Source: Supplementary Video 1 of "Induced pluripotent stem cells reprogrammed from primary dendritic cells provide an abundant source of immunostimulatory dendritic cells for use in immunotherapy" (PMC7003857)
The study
The authors grow dendritic cells from the bone marrow of adult male CBA/Ca mice, reprogram them with non-integrating Sendai virus carrying Oct4, Sox2, Klf4 and c-Myc, and compare the resulting induced pluripotent stem cell (iPSC) line with one made from mouse embryonic fibroblasts. They ask whether the cell type of origin influences what the iPSCs later turn into.

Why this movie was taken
It is part of the basic characterisation of the dendritic-cell-derived iPSC line. To start differentiation, iPSCs are dissociated and cultured in bacteriological dishes, where they form free-floating aggregates called embryoid bodies. The movie shows one embryoid body at day 10 of culture, made from the line at passage 5. It is a single-panel transmitted-light recording with no fluorescent marker described. The large mass in view is the embryoid body. Frame interval, total duration, magnification and scale are not stated, and no clock or scale bar is visible in the first and last frames.

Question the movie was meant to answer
How does an embryoid body from this line behave in suspension culture, and does its behaviour give any clue to the cell types forming in it?

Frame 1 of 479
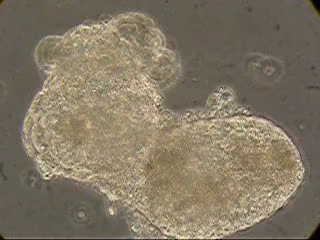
The iPSCs in this embryoid body, made from dendritic cells, have had ten days without the conditions that hold them pluripotent, and they have built a three-dimensional tissue in suspension. In embryoid bodies generally, the outer cells become primitive endoderm lying on a basement membrane, while inner cells pass through gastrulation-like steps into ectoderm, mesoderm and endoderm derivatives. This one has two broad lobes joined at a waist, probably two aggregates that fused, although uneven growth could give the same shape. The lobes are too thick to transmit light well, so their darker interiors could be densely packed or dying cells. A smooth, continuous rim along one lobe suggests an epithelial covering. At the far end of the other lobe, thin-walled translucent blisters look like fluid-filled cysts, which form when an epithelium pumps fluid into a closed cavity. Small rounded cells cling to the waist and edges, probably shed or loosely attached.

No lineage can be assigned from shape alone. Behaviour is the useful test: in mouse embryoid bodies of about this age, mesoderm often yields cardiomyocytes that contract spontaneously, and rhythmic, locally driven deformation would point to them. A single frame cannot show whether this tissue moves.

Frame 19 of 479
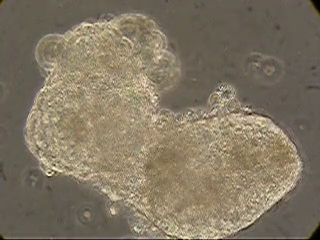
Cells inside the embryoid body have probably just contracted, pulling its outer wall inward. The tissue holds its shape through frame 15, then deforms abruptly: the smooth-rimmed lobe flattens along its shoulder and lower side, leaving a more angular tip, while the outer flank of the other lobe draws in. A nearby out-of-focus cell cluster stays in place, so a shift of the whole field does not explain this. Another loose cell drifts gently throughout, but slow flow would not readily produce such a sudden change of contour.

A long rest followed by a fast pull fits excitable muscle, in which an action potential raises calcium and actin–myosin shortens many coupled cells together. Cardiomyocytes are the leading candidate at this age, though smooth or skeletal muscle remains possible. The lobes do not move quite together: at frame 17 the smooth-rimmed tip has made over half its pull and the other flank only about a sixth, a lag of roughly one frame. The second lobe could be activated later or dragged by the first. One event does not establish a rhythm; relaxation and repetition would.

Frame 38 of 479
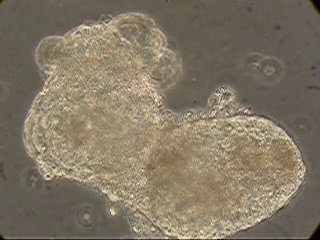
The contractile cells have relaxed, letting the embryoid body recover its resting shape. Its smooth-rimmed lobe is still drawn in at first, then its shoulder and lower side bulge back out and the angular tip rounds off, mostly by about frame 29. The outer flank of the other lobe returns outward as well, while the neighbouring cell cluster stays put. The tissue then holds this contour through frame 38.

Full recovery supports the contraction proposed earlier and argues against a lasting rearrangement or collapse. In muscle generally, calcium is pumped back into stores and out of the cell, and myosin lets go of actin. Here, stretched matrix and passive neighbouring cells probably supply the recoil. A fast pull, a somewhat slower release and then a pause resemble a cardiomyocyte twitch, but without a known frame interval the speed cannot exclude smooth or skeletal muscle. One complete cycle is still not a rhythm; the next contraction's timing and site will be telling.

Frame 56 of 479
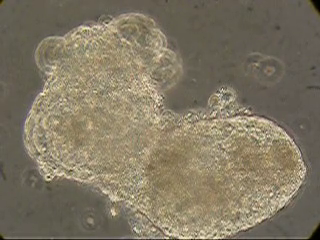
The contractile cells are at rest, and the embryoid body keeps its relaxed shape. Both lobes, the waist and the cysts hold their outlines through frame 56, while the whole body slides very slightly as one rigid piece. The neighbouring cell cluster does not share this slide, so the field is not shifting and the cluster is probably resting on the dish rather than floating freely. A loose cell below the waist drifts several times further in roughly the same direction, so slow flow is probably nudging the body along. Such smooth, shape-preserving movement is quite unlike the earlier abrupt pull.

The quiet phase has now lasted about 27 frames since recovery, against roughly a dozen for the contraction and its release, so the tissue spends most of this stretch uncontracted. If these are cardiomyocytes, calcium is probably low and a few immature pacemaker-like cells may be depolarising slowly toward threshold, which would be invisible here. Slow or irregular firing is plausible in such young tissue, but a long pause fits other excitable muscle too. Without a second beat, neither rhythm nor cardiac identity is established.

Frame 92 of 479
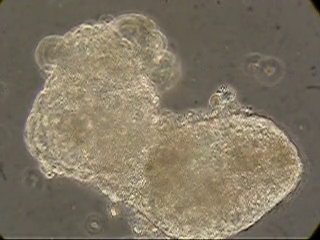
The embryoid body's contractile cells have fired again, after staying quiet through about frame 88. By frame 92 the smooth-rimmed lobe has flattened at its shoulder and lower side into the same angular tip as before, its darker interior has shifted with the wall, and the other lobe's flank and the edge above the waist have drawn in. The neighbouring cluster stays put, so the tissue itself is moving.

The repeated shape suggests that the same coupled cells shorten each time. The order repeats too: at frame 91 the smooth-rimmed tip has made more than half its pull, the other flank about a sixth. In young cardiac tissue, pacemaker-like cells drift to threshold and gap junctions spread the action potential; that would explain a slightly delayed pull in the second lobe, though passive dragging still could too. The thin-walled cysts are carried along with the wall beneath them; their thin walls make them probably passive, but their movement does not prove it.

The two pulls lie about 74 frames apart, mostly spent at rest. Recurrence with no visible trigger strengthens the case for spontaneously beating cardiomyocytes, but one interval cannot show regularity, and other spontaneously active muscle is not excluded.

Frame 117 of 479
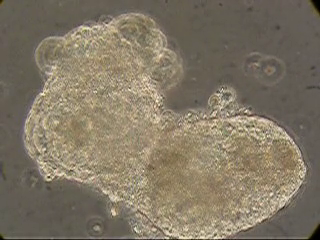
The contractile cells have let go for a second time, and the embryoid body has sprung back to its resting shape. The smooth-rimmed lobe starts to yield by frame 96, and its shoulder and lower side are largely rounded out by frames 100–105. Its darker interior moves outward with the wall, while the other lobe's outer flank and the edge above the waist ease back. After that the tissue holds its shape through frame 117, and the neighbouring cluster has kept its place.

This recovery takes about as many frames as the first and restores much the same contour, so the cycle is reproducible and shows no obvious sign of fatigue or lasting damage. That suits twitches in which calcium is cleared after each action potential and elastic tissue supplies the recoil. The mechanism remains inferred. The long quiet phase has resumed, so a third pull near frame 165 would be the first real test of regular pacemaking.

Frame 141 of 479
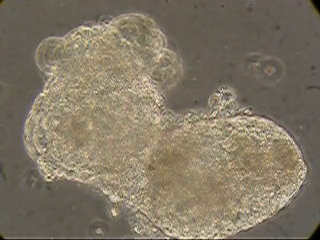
The embryoid body's contractile cells stay at rest. The smooth-rimmed lobe, its darker interior, the other lobe and the cysts all hold their relaxed shape through frame 141, while the loose cell below the waist continues its slight drift in the surrounding fluid.

The tissue has now been quiet for about 36 frames since its second recovery, against roughly 57 between the first recovery and the second pull. The absence of an early beat is therefore consistent with a steady slow rhythm, but cannot yet confirm one. The lack of smaller twitches anywhere along the visible outline also suggests that no independent group of cells is pulling strongly at its own pace, although weak or deep contractions could be hidden in tissue this thick. If these are cardiomyocytes, pacemaker-like cells are probably drifting back toward threshold, an electrical change that transmitted light cannot show.

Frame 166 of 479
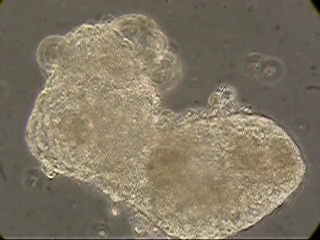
The embryoid body's contractile cells have fired a third time, close to when a steady rhythm predicted. The tissue rests through frame 158. By frame 162 the smooth-rimmed lobe has been pulled into its familiar angular tip, with its lower side straightened and its darker interior drawn inward. The cyst-bearing lobe's outer flank and the small cells attached to it move in too, while the neighbouring cluster stays put. By frame 166 the tip is already easing outward, though recovery is incomplete.

The two intervals between pulls are about 74 and 68 frames, so the timing is fairly regular with modest variation. That strengthens the case for cardiomyocytes driven by intrinsic pacemaker-like cells, in which slow depolarisation sets the pause and each action potential triggers a calcium-driven twitch. The smooth-rimmed lobe leads again: at frame 160 it has made about three-quarters of its pull and the other flank under a third. At frame 166 the order holds in reverse, with the tip half released and the other flank still mostly drawn in. Excitation may therefore begin in or near the smooth-rimmed lobe, although a mechanical delay could look similar. Rhythmic smooth muscle is less likely but not excluded without a time scale or markers.

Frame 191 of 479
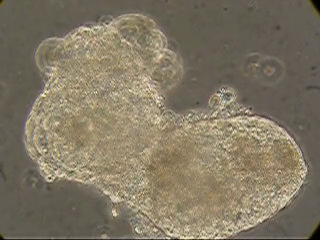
The contractile cells have finished relaxing after the third pull, and the embryoid body is back in its resting phase. Most of the recovery is over by frame 170, with slight further settling by about frame 174. The smooth-rimmed lobe's tip and lower side ease outward, and the outline then holds through frame 191 while the neighbouring cluster stays put.

The cyst-bearing lobe recovers on opposite sides: its outer flank and attached cells move outward and down, while the edge above the waist shifts the other way. Simple dragging by its neighbour would tend to carry both sides together, so this hints that the lobe also shortens, although squeezing of passive tissue could look similar. The stacked contours along its flank separate as it relaxes, perhaps a covering layer no longer pressed against deeper tissue.

Three similar cycles favour a stable pacemaker, probably in cardiomyocytes. A steady rhythm predicts the next pull near frame 230–235.

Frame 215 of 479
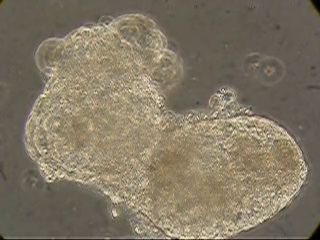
The embryoid body's contractile cells stay at rest, and the tissue holds its relaxed contour through frame 215. Both lobes, their darker interiors and the cysts keep their positions, with no stray twitch and no gradual tightening of the wall. The quiet phase has now lasted about 41 frames since the third recovery, so the next pull is not yet due on a cycle of about 70 frames.

The flat baseline is mildly informative. Smooth muscle often holds tone or tightens in slow waves, whereas this tissue appears to relax fully between brief pulls, as cardiomyocytes do when calcium is cleared after each action potential. Weak tone could still be hidden in so thick a tissue. If pacemaker-like cells are setting the pause, they are probably depolarising toward threshold now, but nothing visible here reports their voltage.

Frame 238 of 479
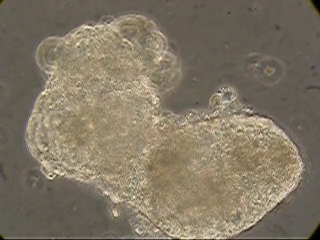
The embryoid body's contractile cells have fired a fourth time, after resting without visible tightening through frame 234. By frame 238 the smooth-rimmed lobe is again an angular tip with a straightened lower side. Its separate darker patches have drawn inward and closed up into one, as expected if shortening bunches the tissue and thickens it along the light path, though a focus shift could contribute.

The cyst-bearing lobe narrows by several per cent: its outer flank and attached cells move in while the edge above the waist moves toward them, away from the smooth-rimmed lobe. The waist between the lobes hardly changes length. A lobe merely pulled by its neighbour would be stretched toward it, so this favours contractile cells in the cyst-bearing lobe too, although squeezing or out-of-plane tilt remains possible.

The pull came at the predicted time, making intervals of about 74, 68 and 77 frames. Such a repeatable, abrupt onset from a flat baseline suits spontaneously beating cardiomyocytes, probably triggered by pacemaker-like cells reaching threshold. The smooth-rimmed lobe again leads: at frame 236 it is well into its pull while the other flank has hardly moved, so the trigger probably lies in or near that lobe.

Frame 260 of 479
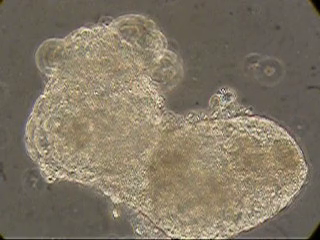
The contractile cells have let go for the fourth time, and the embryoid body has returned to its resting shape. The smooth-rimmed lobe is already easing at frame 242. Its shoulder and lower side are mostly rounded out by frames 245–249, and the contour then holds through frame 260 while the neighbouring cluster stays put.

The pull developed within about four frames, but its release took roughly eleven. That asymmetry suits a twitch in which calcium arrives quickly and is cleared more slowly, with elastic recoil following, although viscous drag within the tissue could also slow the return.

The lobe's darker patches separate again as the wall moves out, so their merging was tied to the contraction, probably through bunching of the tissue rather than random focus drift. The cyst-bearing lobe is released a frame or two after its partner: it is still fully drawn in at frame 242, then widens on both sides. Its cysts return with it, those on the waist side travelling about as far as the contracting flank, so they ride on moving tissue rather than staying apart from it.

Four matching cycles further favour beating cardiomyocytes under a stable pacemaker. The next pull should come near frame 308–315.

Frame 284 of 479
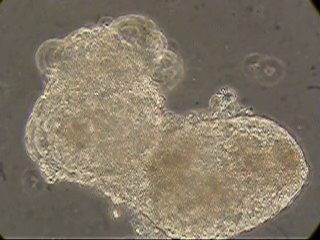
The contractile cells stay at rest, and the embryoid body holds its relaxed contour through frame 284. The smooth-rimmed lobe, its separated darker patches, the cyst-bearing lobe and the waist show no pull beyond flicker between frames, so the slow tail of the fourth release appears to be over.

The tissue has now been quiet for about 35 frames since that recovery, as expected midway through a cycle of roughly 70–75 frames. It shows no secondary twitch after the beat. In cardiomyocytes, poorly controlled calcium release can cause such aftercontractions, so their absence fits orderly calcium handling if these are cardiac cells, though weak or deep twitches could escape notice in tissue this thick. The return to much the same resting shape also suggests that beating is not remodelling the tissue over these few cycles. The pacemaker remains inferred, and a fifth pull near frame 308–315 is still the test.

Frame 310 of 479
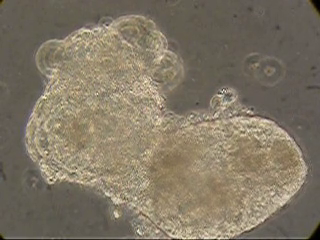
The embryoid body's contractile cells have just begun a fifth pull, on schedule after resting without visible tightening through frame 306. By frame 310 the smooth-rimmed lobe has flattened at the shoulder and straightened along its lower side, but its tip has made only about a third of its usual retraction and its darker patches remain partly separate. Since release takes about eleven frames, this partial shape after a resting frame 306 must be the start of shortening; smeared texture in that lobe fits cells moving during the exposure.

The cyst-bearing lobe's outer flank and the edge above the waist have hardly moved. The order matches the earlier beats, so shortening consistently begins in the smooth-rimmed lobe and reaches its partner later, perhaps through gap junctions or by pulling. The lag is not just a smaller movement escaping notice, because the second lobe has completed a far smaller fraction of its own pull.

Four intervals of about 68–77 frames make a stable intrinsic pacemaker, and hence beating cardiomyocytes, the best explanation, though markers would be needed to prove it.

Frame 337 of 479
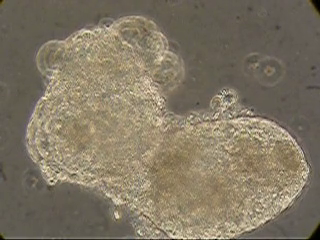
The contractile cells have completed the fifth pull and relaxed. By frame 315 the smooth-rimmed lobe's tip has retracted further and its darker patches have run together. The cyst-bearing lobe's outer flank and attached cells, almost unmoved at frame 310, are now fully drawn in, about two or three frames after its partner peaked. The edge above the waist moves toward that flank and away from the smooth-rimmed lobe, while the waist itself keeps its length. Dragging by the first lobe would pull that edge the opposite way, so delayed active shortening in the second lobe is the better explanation, probably by conduction through coupled cells. A stretch-triggered response to the first lobe's pull is another possibility.

The smooth-rimmed release is well under way by frame 319, with the tip mostly back out, while the other lobe is still partly drawn in. The darker patches separate more clearly by frames 323–328, and the tissue then rests through frame 337.

The cycle remains reproducible, as expected if pacemaker-driven cardiomyocytes clear calcium fully between beats. A sixth pull should come near frame 380–385.

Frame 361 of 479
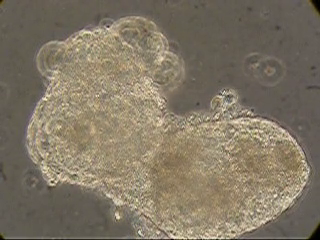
The embryoid body's contractile cells are resting again, and the tissue keeps its relaxed contour through frame 361. Both lobes, their darker interiors and the cysts show no local pull; they only slide and turn very slightly together, with no change in size, so slow flow is probably moving the whole body rather than growth or tone changing it. About 33 frames have passed since the fifth release ended, so the silence is expected midway through a cycle of roughly 70–75 frames.

The cyst-bearing lobe is informative here: its layered flank keeps its shape, and it has not visibly twitched alone in any rest so far. If it contains contractile cells, they are probably captured by the same pacemaker as the smooth-rimmed lobe. In other work, neighbouring cardiomyocyte clusters come to beat together through electrical contacts, and cardiac spheroids linked only mechanically can synchronise too [PMC8313529]. A passive lobe would be just as silent, so this rest alone does not separate the possibilities. The sixth pull is still expected near frame 380–385.

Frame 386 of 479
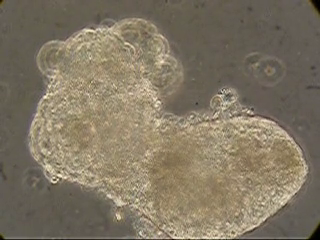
The embryoid body's contractile cells have fired a sixth time, on schedule and from a flat baseline that lasted through frame 378. By frame 382 the smooth-rimmed lobe has a retracted, angular tip, a straightened lower side and closer-packed dark patches. By frame 386 that tip is already easing outward, yet the cyst-bearing lobe is still strongly drawn in, having peaked between the two: its outer flank and the edge above the waist remain pulled toward each other, and tissue beside the cysts has shifted.

This lag fits the earlier beats: shortening in the cyst-bearing lobe trails its partner by one to two frames on the way in and about two on the way out. A passive lobe dragged by its partner should begin to recover with it, so active shortening in both lobes, triggered in sequence through coupled cells, gains support. Slow viscoelastic recoil could still contribute to the late release.

Five intervals of about 68–77 frames further favour pacemaker-driven cardiomyocytes, though their identity remains unproven without markers.

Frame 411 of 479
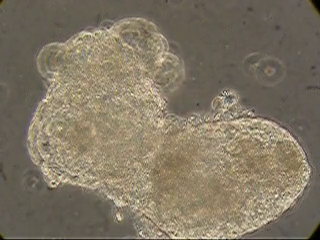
The contractile cells have finished relaxing from the sixth pull, and the embryoid body is back at rest. Most of the recovery falls between frames 386 and 394: the smooth-rimmed lobe extends its tip and its dark patches separate, while the cyst-bearing lobe widens in both directions, its outer flank and attached cells moving outward as the edge above the waist shifts the other way. The contour then holds through frame 411.

The cyst-bearing lobe was still drawn in at frame 386, yet most of its widening is done by frame 390 and it settles at about the same time as its partner. Sluggish passive recoil would more likely leave a long tail, so this slightly favours delayed active shortening there, perhaps in coupled cardiomyocytes. Squeezing by the neighbouring lobe remains possible.

The release again takes roughly a dozen frames, so calcium clearance and elastic recoil, if those set its pace, have not visibly slowed over six beats. A seventh pull is due near frame 450–455.

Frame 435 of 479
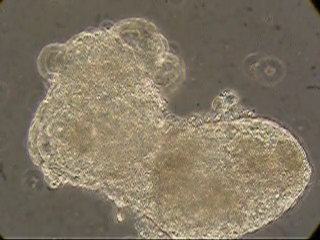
The embryoid body's contractile cells stay at rest, and the tissue keeps its relaxed contour through frame 435. Both lobes, their darker interiors, the layered flank and the cysts show nothing beyond flicker between frames. This silence is expected, as about 40 frames have passed since the sixth release and the next pull is not due until near frame 450–455.

Each rest lasts several times longer than the visible pull and release together. The beat interval is therefore probably not limited by how fast the muscle can relax; if these are cardiomyocytes, the slow step is more likely the drift of pacemaker-like cells toward threshold. In other work, young stem-cell-derived cardiomyocytes depolarise spontaneously through pacemaker currents and calcium cycling. Neither voltage nor calcium is visible here, so slow electrical or calcium recovery that outlasts the mechanical release could also contribute to the pause.

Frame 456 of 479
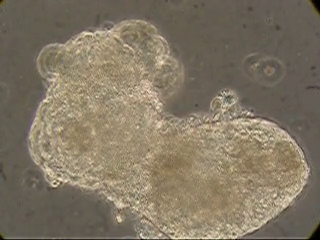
The embryoid body's contractile cells have fired a seventh time, and again the two lobes shorten in sequence. The tissue is at rest at frame 445. By frame 449 the smooth-rimmed lobe has retracted its tip, straightened its lower side and bunched its dark patches, while the cyst-bearing lobe has made only about a quarter of its narrowing. That lobe narrows fully by frame 453 and is still more than half drawn in at frame 456, its cysts carried along, although its partner has nearly released.

The same order in every beat suggests that excitation starts in or near the smooth-rimmed lobe and spreads across the waist, probably through gap junctions between cardiomyocytes. Each lobe shortens almost as a unit and the delay falls mainly at the waist, as expected if a narrow bridge slows conduction. Passive pulling is less likely, because the second lobe's edge moves away from the first. Mechanical triggering is not excluded: cardiac spheroids without direct contact can synchronise mechanically [PMC8313529]. Calcium or voltage imaging would be needed to separate these.

The pull came slightly earlier than predicted, about 68 frames after the last. Such modest variation suits an immature intrinsic pacemaker.

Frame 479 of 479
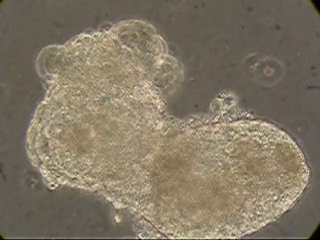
The contractile cells have let go for the seventh time, and the embryoid body ends the movie uncontracted. The smooth-rimmed lobe regains its shape first. The cyst-bearing lobe, still drawn in at frame 456, widens mostly by frame 460 with slight settling by about 464, and the layers along its flank separate again. The lobes therefore let go in the same order as they pulled, as delayed active shortening in the second lobe would explain, although slow elastic recoil may contribute. The body as a whole does not return to its earlier position: it ends displaced and rocks slightly as one rigid piece. The neighbouring cluster shifts a little as well, so disturbed medium or dish is a likelier cause than contraction.

Seven similar pulls at roughly 68–77-frame intervals, each fully reversed in shape, make pacemaker-driven cardiomyocytes the best explanation. The dendritic-cell-derived line has therefore produced contractile tissue, probably cardiac mesoderm. The beat rate in real time is unknown, and markers such as cardiac troponin would be needed to prove identity. One embryoid body also cannot show whether cell of origin biases differentiation.

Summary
After ten days of differentiation, the embryoid body contains excitable tissue that contracts in a regular, self-driven rhythm. It pulled inward seven times, starting near frames 16, 89, 158, 235, 309, 379 and 447, or every 68–77 frames (mean about 72). In each cycle, the smooth-rimmed lobe retracted its tip within about four frames, relaxed over roughly ten, then rested for about 55–60. The cyst-bearing lobe narrowed by about 6% in every beat, one to two frames later, and its thin-walled cysts rode with the moving wall.

Pacemaker-like cells probably depolarise slowly to threshold during each rest. Action potentials would then raise calcium in coupled cardiomyocytes, actin–myosin would shorten them, and calcium clearance with elastic recoil would restore the shape. None of these molecular steps is visible here.

Between beats the whole body slid slowly by about 3% of its length and turned by less than two degrees. Its resting size stayed constant within about 0.3%, so this is drift, not growth; a loose cell moved further in roughly the same direction, so slow flow is the likely cause. Around and after the last beat the body was also displaced and rocked as a rigid piece, probably by a disturbance of the medium or dish.

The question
The movie clearly answers how this embryoid body behaves: it contracts spontaneously, rhythmically and reversibly. Rest and contraction are plain at frames 86 and 92, 158 and 162, and 234 and 238; recovery shows at frames 117, 260 and 479, and the kymograph shows all seven beats.

It answers the cell-type question only partly. Abrupt twitches from a flat baseline make cardiomyocytes, and so mesoderm, the best explanation; in other work, mouse embryoid bodies develop beating cardiac areas within ten days [PMC10339090]. Rhythmic smooth muscle or spontaneously twitching skeletal muscle is not excluded without markers or a time scale. One embryoid body, with no fibroblast-derived comparison, says nothing about whether cell of origin biases differentiation.

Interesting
First, the cyst-bearing lobe lagged the smooth-rimmed lobe in all seven beats, both contracting and releasing later (for example frames 17, 91, 160, 236, 310 and 449). Its edge above the waist moved away from the smooth-rimmed lobe, and the waist kept its length, which passive dragging does not explain. Both lobes therefore probably contain contractile cells, with excitation starting in or near the smooth-rimmed lobe and delayed at the waist. Confidence is high for the lag, moderate for active shortening in both lobes and low for how the signal crosses: gap junctions are likely, but cardiac spheroids can also synchronise mechanically [PMC8313529]. Calcium imaging, gap-junction block, and blebbistatin to stop motion while sparing excitation would separate them.

Second, no part of the tissue that could be tracked twitched alone, and each interval stayed within about 7% of the mean. One dominant pacemaker may capture all the contractile cells. Confidence is moderate, as weak or deep beats could be hidden. Voltage imaging, HCN-channel block with ivabradine, which alters beating in mouse stem-cell-derived cardiomyocytes [PMC4575154], and cutting the waist would test this.

Third, the cysts moved as far as some of the contracting wall and were distorted by a few per cent, so they are mechanically loaded at every beat, probably passively. They may be fluid-filled endodermal epithelium. Yolk-sac endoderm is the traditional guess, but one study found mouse cystic embryoid bodies closer to embryonic, fetal-liver-like endoderm [PMC4454777]. Endoderm of some kinds can promote heart formation in nearby mesoderm [PMC2958120], but nothing here shows such signalling. Confidence is low. Staining sections for AFP, FOXA2 and cardiac troponin would map these tissues; AFP alone would not separate yolk-sac from embryonic endoderm.

